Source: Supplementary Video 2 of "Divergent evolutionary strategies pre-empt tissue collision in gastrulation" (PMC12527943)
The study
The authors compare fly species and use genetic and optogenetic perturbation in Drosophila melanogaster to study how neighbouring tissues affect each other mechanically during gastrulation. One focus is the cephalic furrow (CF), a transient epithelial fold at the boundary between head and trunk, whose function was unknown.

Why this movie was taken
It compares a control embryo (left; eve1KO/+ in the matching figure) with an eve1KO embryo (right), engineered to lack expression of the first stripe of the patterning gene even-skipped. Both express MyoII-mKate2, a tag on non-muscle myosin II (grey; brighter means more myosin). Top panels: lateral surface projection of the head region, tapered head end at left. Bottom panels: z-axis reslice, a side-on section through the epithelium, outer surface up. The white rectangle and any coloured arrows are the authors' annotations. The printed clock is min:sec relative to gastrulation onset, from -06:40 to 49:10, about 50 s per frame. Scale bars 30 µm.

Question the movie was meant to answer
How do myosin distribution and the shape of the epithelium at the head–trunk boundary change over time in each genotype?

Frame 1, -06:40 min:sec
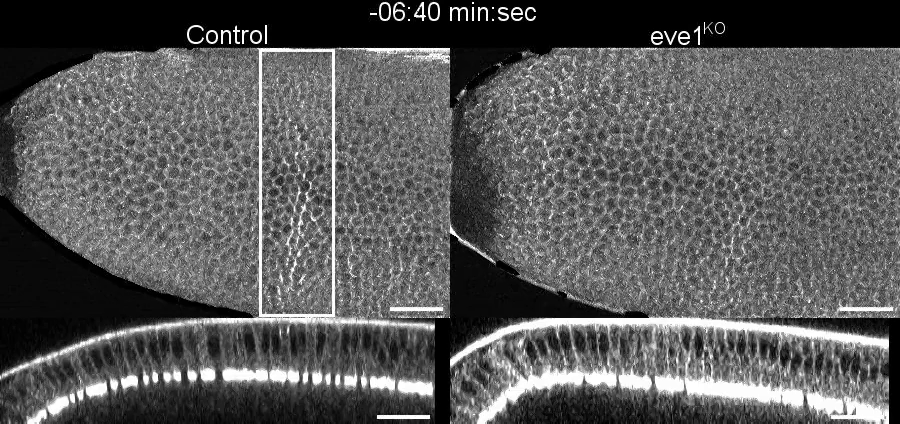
The blastoderm is finishing cellularization: a single sheet of tall columnar cells encloses the yolk, and myosin II is densest at the cell bases, where the actomyosin of the ingrowing membrane front closes off each cell. Both reslices show this strong basal band beneath a smooth, unfolded epithelium.

Anterior-posterior patterning already distinguishes rows of cells within this sheet. From other work, even-skipped (here its first stripe) and the head gene buttonhead position the cephalic furrow: initiator cells shorten and sink, drawing their neighbours into a deep fold that later unfolds (PMC12527948). Removing that stripe tests what the head–trunk boundary does without this programmed fold, while neighbouring tissues begin to move, including the dividing head and the extending germband.

In the control, the boundary is already marked out by myosin. It is enriched along chains of roughly dorsoventral cell junctions inside the marked region, and the reslice shows short bright segments just below the apical surface there, while the basal surface is still level with its flanks. This could reflect tension building before shape changes, which the myosin signal alone cannot show. The eve1KO cells have only a fainter, patchier junctional line in a similar region, so myosin polarity is reduced, though not clearly absent. Whether that remnant can fold the tissue cannot be judged yet.

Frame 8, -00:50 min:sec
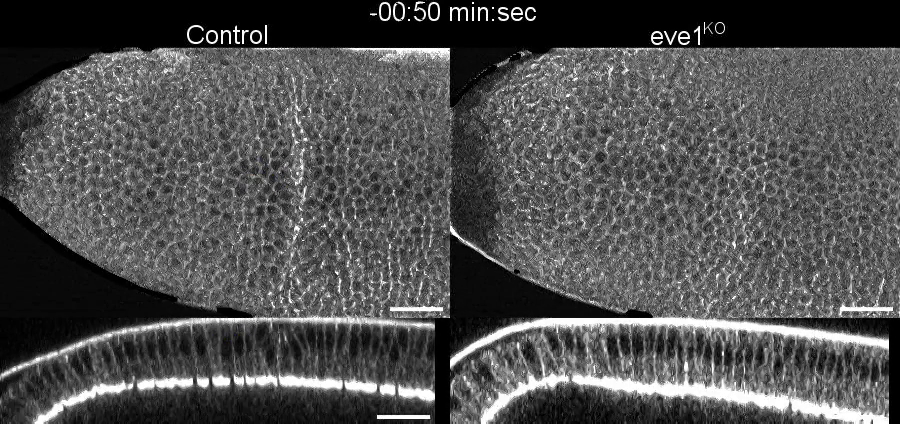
The control's presumptive initiator cells are now narrowing their outer ends, before the sheet visibly bends. The two myosin-rich junction chains that flanked a narrow row of cells draw together, merging along much of their length by about -02:30, and the line extends dorsally to span most of the visible flank. The simplest reading is that junctional actomyosin shortens the cells along the head–trunk axis. Myosin linked from cell to cell probably also carries tension around the embryo's curved circumference, which would help pull the row inward. In section, the bright segments now reach about 10 µm below the surface, deeper than before, from junctions starting to sink or from myosin along the lateral membranes, whose contraction shortens initiator cells in other work (PMC12527948). The basal surface is still level with its flanks, so myosin organization and cell narrowing precede bending; the smooth outer contour says little, because it is probably partly vitelline envelope.

The eve1KO boundary does not make this transition: its junctional myosin stays faint and broken, supporting a role for stripe 1 in aligning and concentrating it. Separate, shorter dorsoventral myosin lines strengthen in the control's ventral trunk and, more weakly, in the mutant's. These probably reflect trunk planar polarity, which in other work drives germband cell rearrangement, so the mutant defect seems local to the boundary.

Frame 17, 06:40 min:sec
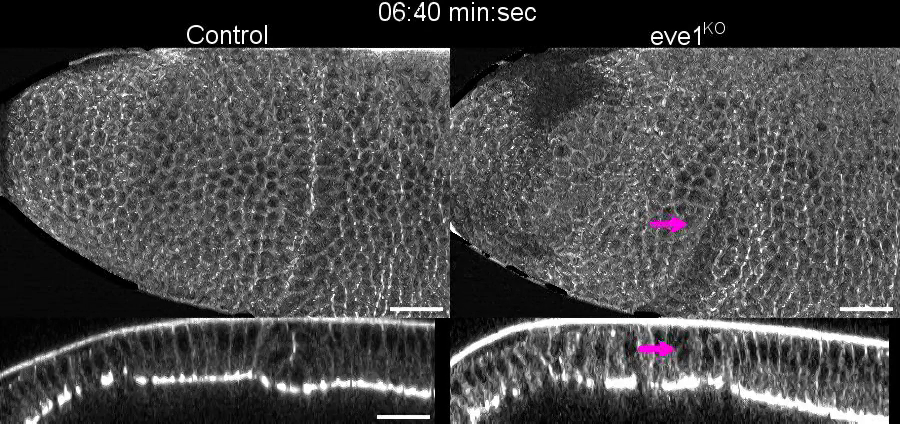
The control's initiator cells are sinking into the epithelium and building the cephalic furrow, and they began well before 06:40. In section, the myosin-rich segment lies about 12 µm deep by 01:40 and 14 µm by 03:20, and the basal surface starts bulging toward the yolk from about 02:30–03:20, reaching roughly 5 µm by 06:40. The merged myosin cable persists at the surface while neighbouring cells curve around it, consistent with shortening initiator cells displacing material basally and pulling their neighbours inward.

The eve1KO boundary deforms differently. A curved ventrolateral shadow appears by about 04:10 and deepens, suggesting a shallow depression, but no continuous myosin cable lines it and the section shows no comparable inward-moving segment. Compression from neighbouring tissue could produce this; residual local contraction remains possible. Lateral head cells enlarge and round from about 03:20, probably entering mitosis, which could add pressure. Below the mutant head, the basal myosin band breaks into blocks by 05:00–06:40, perhaps where rounding cells let go of their base, as mitotic cells do in other work (PMC12527948).

The mutant's dorsal head darkens from about 05:00 as tissue there drops below the projected surface. The control's dorsal head edge develops a thinner dark rim over the same minutes, so this depression is not specific to losing the furrow.

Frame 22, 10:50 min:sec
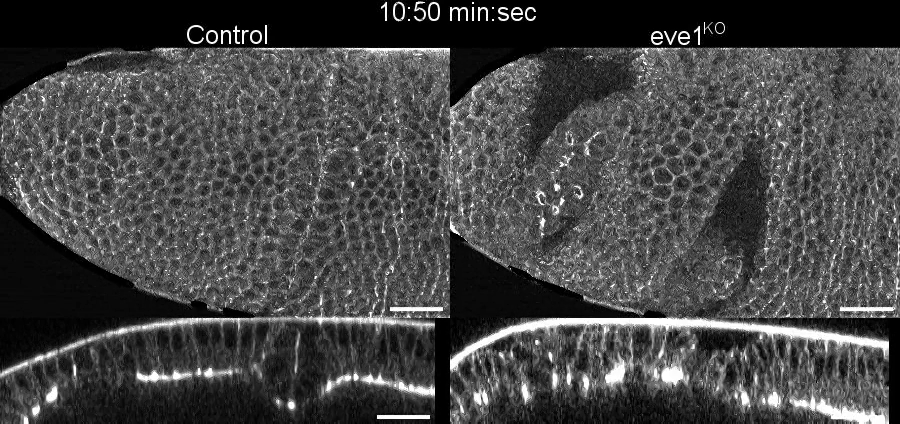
The control's cephalic furrow is now a deep, narrow fold. Its initiator cells have carried the basal bulge about 18 µm toward the yolk, while neighbouring cells roll in and press their apical faces together along a straight midline. The surface myosin cable fades after about 09:10, probably because the most myosin-rich cells now lie below the projected layer, leaving a tight seam. Basally, the cellularization myosin band is disappearing: in the control it goes from nearly continuous at 01:40 to covering about half the section by 10:00, thinning at the furrow walls. In other work ectoderm loses basal myosin during gastrulation (PMC6276876), which probably lets cells change shape.

The eve1KO boundary instead buckles. Its suspected depression is now confirmed: from about 07:30 the section shows the apical surface separating from the envelope, and by 10:50 the gap is a wide, shallow wedge, about 30 µm across at the surface, without a myosin-lined floor. This favours compression over local apical constriction. Head cells beside it enlarge into clear polygons, probably mitotic, and farther anterior bright myosin rings multiply from about 09:10, consistent with cytokinesis. The depression precedes these rings, so apical expansion during mitosis, or trunk movement, is a likelier initial push than ring contraction. No comparable rings appear in the control yet, so the embryos may not be perfectly stage-matched.

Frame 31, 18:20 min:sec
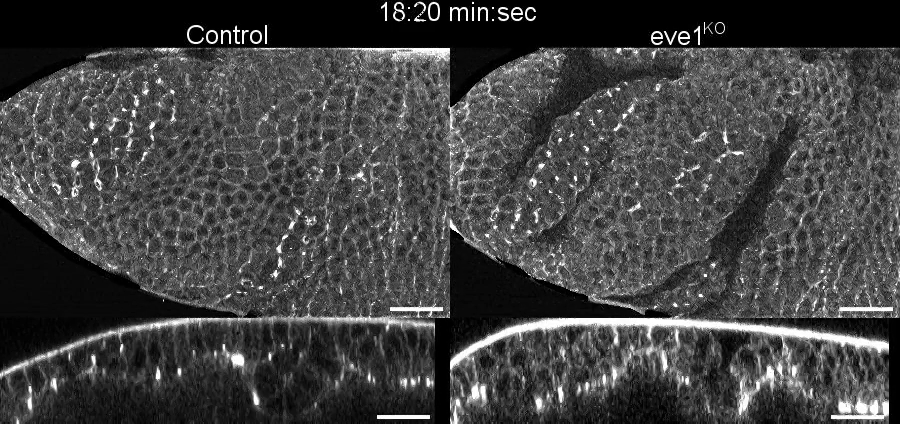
Both heads are now dividing, but the eve1KO tissue buckles far more. In the control, myosin rings appear beside the furrow and in the anterior head from about 15:00, then become rows of short, bright bars, consistent with cytokinesis. The lag behind the mutant's first rings supports imperfect stage matching. The control is not perfectly smooth: the furrow's ventral end gapes briefly around 12:30–14:10, and the dorsal head rim stays depressed. Yet no wide wedge opens at its boundary, probably because the cephalic furrow, still deep and mostly closed, has already taken up tissue and can absorb compression. Its basal myosin band is largely gone by 16:40, apart from a bright patch on the head-side wall of the fold.

The mutant's boundary wedge deepens until about 14:10 and then narrows into an oblique slit as its walls converge, and a ventral groove joins it around dividing cells. The basal surface is already wavy by about 12:30, bulging under the wedge and rising beneath the tissue on both sides. The epithelium is therefore bending through its thickness, though the rising flanks may partly be cells rounding apically and shortening. Anterior rings shrink to dots, probably completing cytokinesis, while the enlarged lateral head cells lose their sharp outlines and gain bright myosin lines only by 18:20. Folding therefore outpaces division there, still favouring mitotic expansion or trunk compression over ring contraction.

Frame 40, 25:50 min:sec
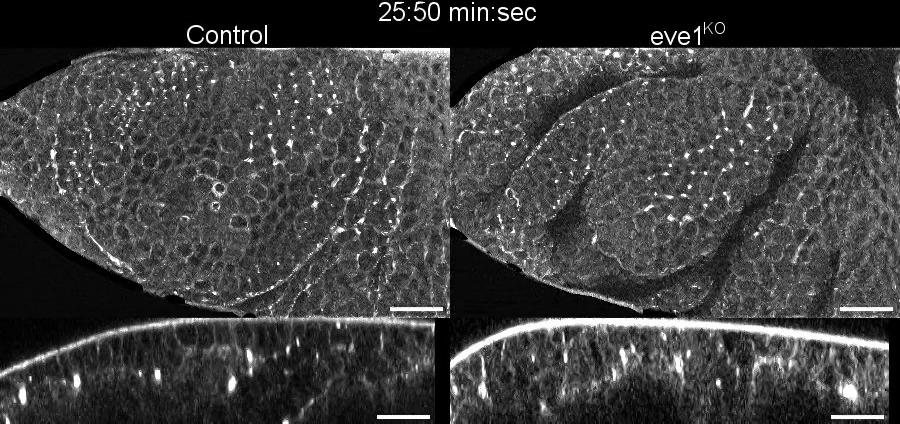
Mitosis now spreads through both heads and into the trunk, and new depressions remain much larger in eve1KO. In the mutant's lateral head, myosin bars peak around 20:00–21:40 and shrink to dots by 25:50, consistent with completed cytokinesis. The boundary slit narrows to about 11 µm but persists, so ongoing division there is not needed to keep it folded. The dorsal trunk behind it drops below the surface over a rapidly growing patch, mostly between 17:30 and 23:20. Trunk cells round up from about 20:50, probably entering mitosis, and a shallow groove forms among them posteroventrally from about 21:40. Another groove widens at the anteroventral edge of the lateral head, leaving that tissue as a dome between troughs. Buckling at edges of expanding domains fits mitotic compression, with trunk movement probably contributing, especially dorsally.

The control's furrow stays closed, with myosin along its ventral seam, while dorsolateral head and trunk cells beside it divide, supporting its proposed role as a compression sink. Its dorsal head depression recedes by 22:30, but a short slit opens in the ventral trunk by about 25:00, along a dorsoventral myosin line that has persisted there since about 09:10. Isolated myosin rings in the lateral head from 22:30 are probably cytokinetic rings seen end-on, implying divisions perpendicular to the surface, which other work reports in one head domain.

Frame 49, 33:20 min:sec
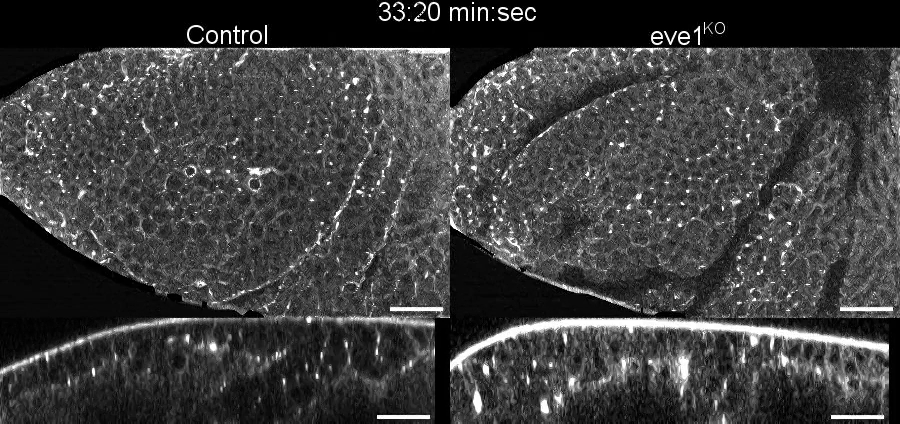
The eve1KO trunk is now dividing and folding on both sides of its mitotic domain. Cells just behind the boundary slit form myosin bars at 26:40–28:20 that shrink to dots by 30:00–31:40, supporting the earlier reading of mitotic rounding. From about 26:40 a thin groove extends ventrally from the sunken dorsal tissue, along that domain's posterior edge, toward the widening posteroventral groove. Both are wider after the bars have peaked, so ring contraction is not needed; ongoing trunk compression, probably from germband extension, may help. The trough inside the lateral head becomes shallower after its neighbours divide, as expected if it partly reflected temporary mitotic expansion, whereas the boundary slit persists. In section, a bright myosin segment grows at the base of the slit's head-side wall from about 29:10, possibly a contractile band or simply crowded cell bases.

Control lateral head cells keep dividing asynchronously, with end-on rings turning over between frames, while the furrow remains closed along nearly all its length. The crease in the ventral trunk behind it lengthens along its myosin line, at the posterior edge of a strip that has just divided. Its position resembles that of the mutant's trunk grooves, so the genotypes differ here in extent. Parasegment borders carry actomyosin from stage 8, but their grooves normally form about two hours later (PMC5964650), so this is probably not an ordinary parasegment groove.

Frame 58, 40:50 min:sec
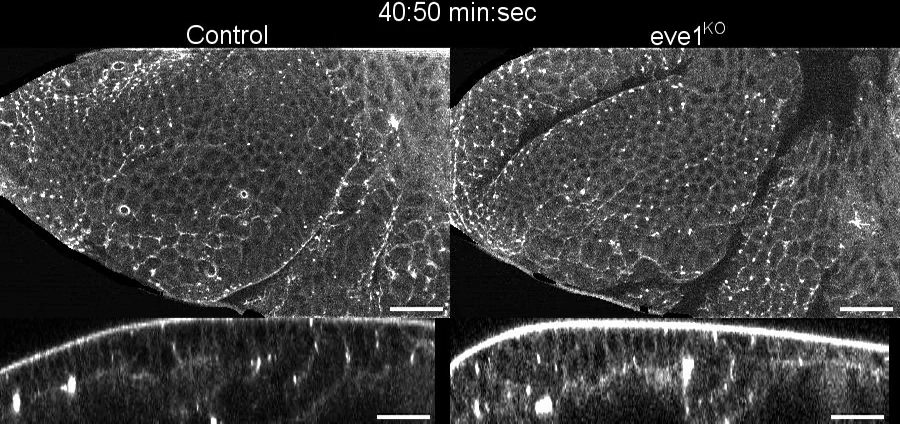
The eve1KO epithelium is now recovering from much of its buckling. Both trunk grooves reverse: the thin one withdraws toward the sunken dorsal tissue, while the posteroventral one shrinks from about 35:50 to a small notch by 38:20. The head troughs also narrow, and the lateral head becomes a more regular mosaic of small cells. Reversal suggests temporary compression, relieved as mitotic cells become smaller daughters and probably as trunk movement slows. The boundary slit narrows to roughly 5 µm but persists. In section, the arched basal surfaces beside it flatten while a U-shaped bulge remains, and the basal myosin segment on its head-side wall brightens, so the boundary may be more stably folded.

Mutant trunk cells behind the slit swell into large rounded outlines from about 38:20, possibly entering another round of mitosis, yet the nearby notch does not reopen. Mitotic rounding therefore does not suffice to buckle tissue at every stage; expanding cells may even fill the earlier grooves.

The control's furrow remains a closed seam along most of its length, although its dorsal myosin line becomes patchier and a small wedge at its ventral tip begins to enlarge by 40:50. Ventrolateral head and trunk cells enlarge beside it without opening new depressions. The trunk crease narrows, and its myosin line starts to resolve into two. Compact myosin foci appear in both trunks; their cause is unclear.

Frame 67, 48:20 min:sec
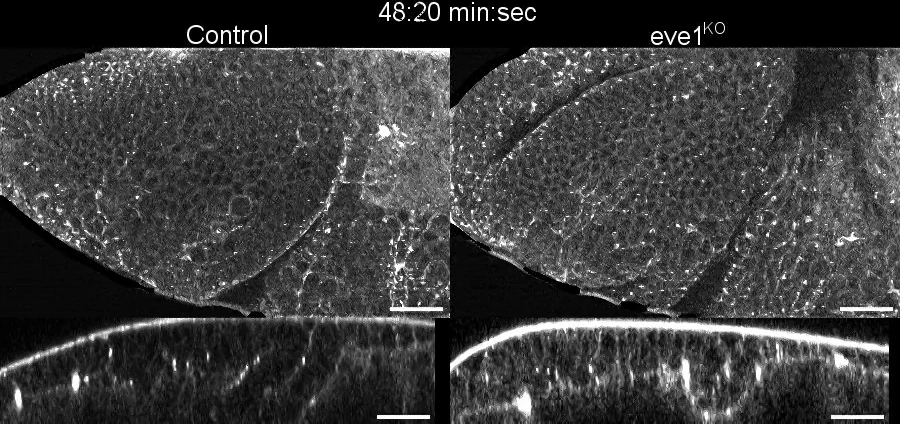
The eve1KO boundary is now closing at the surface without having flattened. Its slit shrinks along the mid-flank to a line about 2–3 µm wide from about 45:00, leaving dark ventral and dorsal pockets, but the section still shows a deep basal bulge, outlined by myosin and brightest on its head-side wall. The walls are therefore probably meeting over a persistent fold. Nearby trunk cells lose their large rounded outlines, probably finishing another division, and the ventral notch disappears, extending the recovery.

The control's furrow remains deep and tilted in section, but its ventral end keeps opening: the wedge nearly triples in area from 40:50 to 48:20, possibly the start of unfolding. Two neighbouring end-on rings beside the seam constrict in turn, one from about 42:30 to 44:10 and the next from about 44:10 to 46:40, directly supporting cytokinesis there. The first narrows from roughly 10 to 4 µm in under two minutes.

The trunk crease closes between two punctate myosin rows. At 43:20–44:10 a thin dark slit still separates them, so they are probably its two lips; from 45:00 the slit is lost and the rows remain. Because a myosin line has marked this position since about 09:10, the lips probably formed along a supracellular cable like those at parasegment borders (PMC5964650), which would make the structure more than a passive crease.

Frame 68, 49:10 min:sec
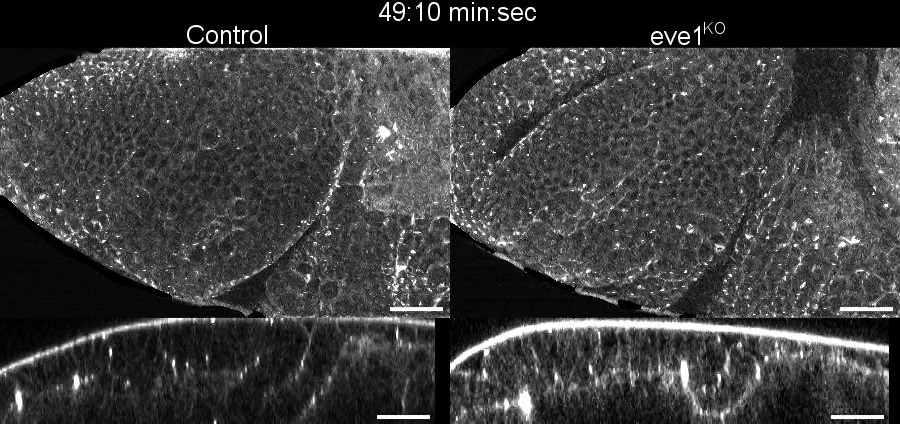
The eve1KO boundary is still folded as the movie ends. Basal myosin outlines a deep, U-shaped bulge toward the yolk while the outer surface nearly closes over it, supporting a retained fold rather than recovery. Its mid-flank slit is still traceable as a thin line, about as wide as at 48:20, so closure is incomplete. The dorsal head groove and the sunken dorsal trunk patch also remain, so the mutant's recovery is mainly in its lateral and ventral trunk grooves.

The control's furrow persists too. Myosin now traces its inclined fold from near the apical surface to depth, and the ventral wedge is slightly larger, continuing the gradual opening of the last several minutes; full unfolding is not seen. Two large, round myosin outlines in the lateral head fade without first shrinking. At about 12 µm across they may be the cortex of rounded cells rather than constricting rings, so they do not by themselves show division. Large rounded cells near the wedge are probably mitotic. The paired myosin rows in the ventral trunk are still traceable among rounded cells, and 50 s is too short to tell whether they are breaking up.

The clearest contrast is the route: an early, myosin-lined inward fold in control, later and broader buckling in eve1KO.

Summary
The head–trunk epithelium folds by two routes. In the control, patterned cells build their fold actively. Myosin II already lines boundary junctions at -06:40, and the flanking chains merge by about -02:30. The initiator cells sink from about 01:40–03:20, and a deep, closed cephalic furrow forms by 10:50. It persists to 49:10, although its ventral end opens progressively from about 40:50. Additional folding is small: a dorsal head depression that recedes by 22:30, and a narrow ventral trunk crease from about 25:00.

In eve1KO, boundary myosin starts faint and broken. A shallow depression appears by about 04:10 and opens in section from 07:30, as nearby cells enlarge, probably in mitosis. Further grooves border dividing domains, and the dorsal trunk sinks by 25:50. Most trunk grooves recede by 40:50, but the boundary fold remains at 49:10. This suggests passive buckling under mitotic expansion and trunk movement. The control furrow probably absorbs that compression, though the movie measures no forces.

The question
The movie answers the descriptive question clearly for these two embryos. In the control, aligned junctional myosin (-06:40 to -00:50) precedes cell sinking (01:40 to 06:40), and the resulting furrow stays narrow and mostly closed (10:50 to 49:10). In eve1KO, boundary myosin is weaker and discontinuous. An open wedge forms later, without a myosin-lined floor (07:30 to 10:50), and additional grooves follow (to 33:20). The basal myosin band left from cellularization breaks up in both (from about 05:00), leaving scattered patches. A bright basal segment then grows on the head-side wall of the mutant fold from about 29:10, and myosin outlines the persistent U-shaped bulge by 40:50.

The mechanical cause is answered only partly. Timing favours external compression, and in other eve mutants blocking germband extension prevents such folds (PMC12527948). But here mitosis and trunk movement overlap, residual contraction is not excluded, and the embryos may be imperfectly stage-matched.

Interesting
First, isolated end-on cytokinetic rings recur in the control lateral head (22:30 to 40:50), but only a few appear in eve1KO (28:20, 36:40). Buckling might alter division orientation, or tilt rings out of view. Confidence is low. Spindle and membrane markers, with angles measured against the local surface in several embryos, would test this.

Second, eve1KO trunk grooves reverse while the boundary fold persists. Ectopic folds in other furrow mutants unfold faster than the normal furrow (PMC12527948), so this persistence is notable. The boundary may be remodelled or held by continuing compression, and the growing basal myosin segment could stabilize it or simply mark crowded cell bases. Laser cuts beside the fold or local late myosin inhibition could separate these possibilities.

Third, the control's trunk crease opens along a dorsoventral myosin line present since about 09:10, in a position resembling the mutant's trunk grooves. Existing contractile lines may bias where compressed tissue creases, with or without the furrow. I am fairly confident of the position but not of the cause. Marking parasegment borders, and blocking mitosis or trunk movement, would test it.

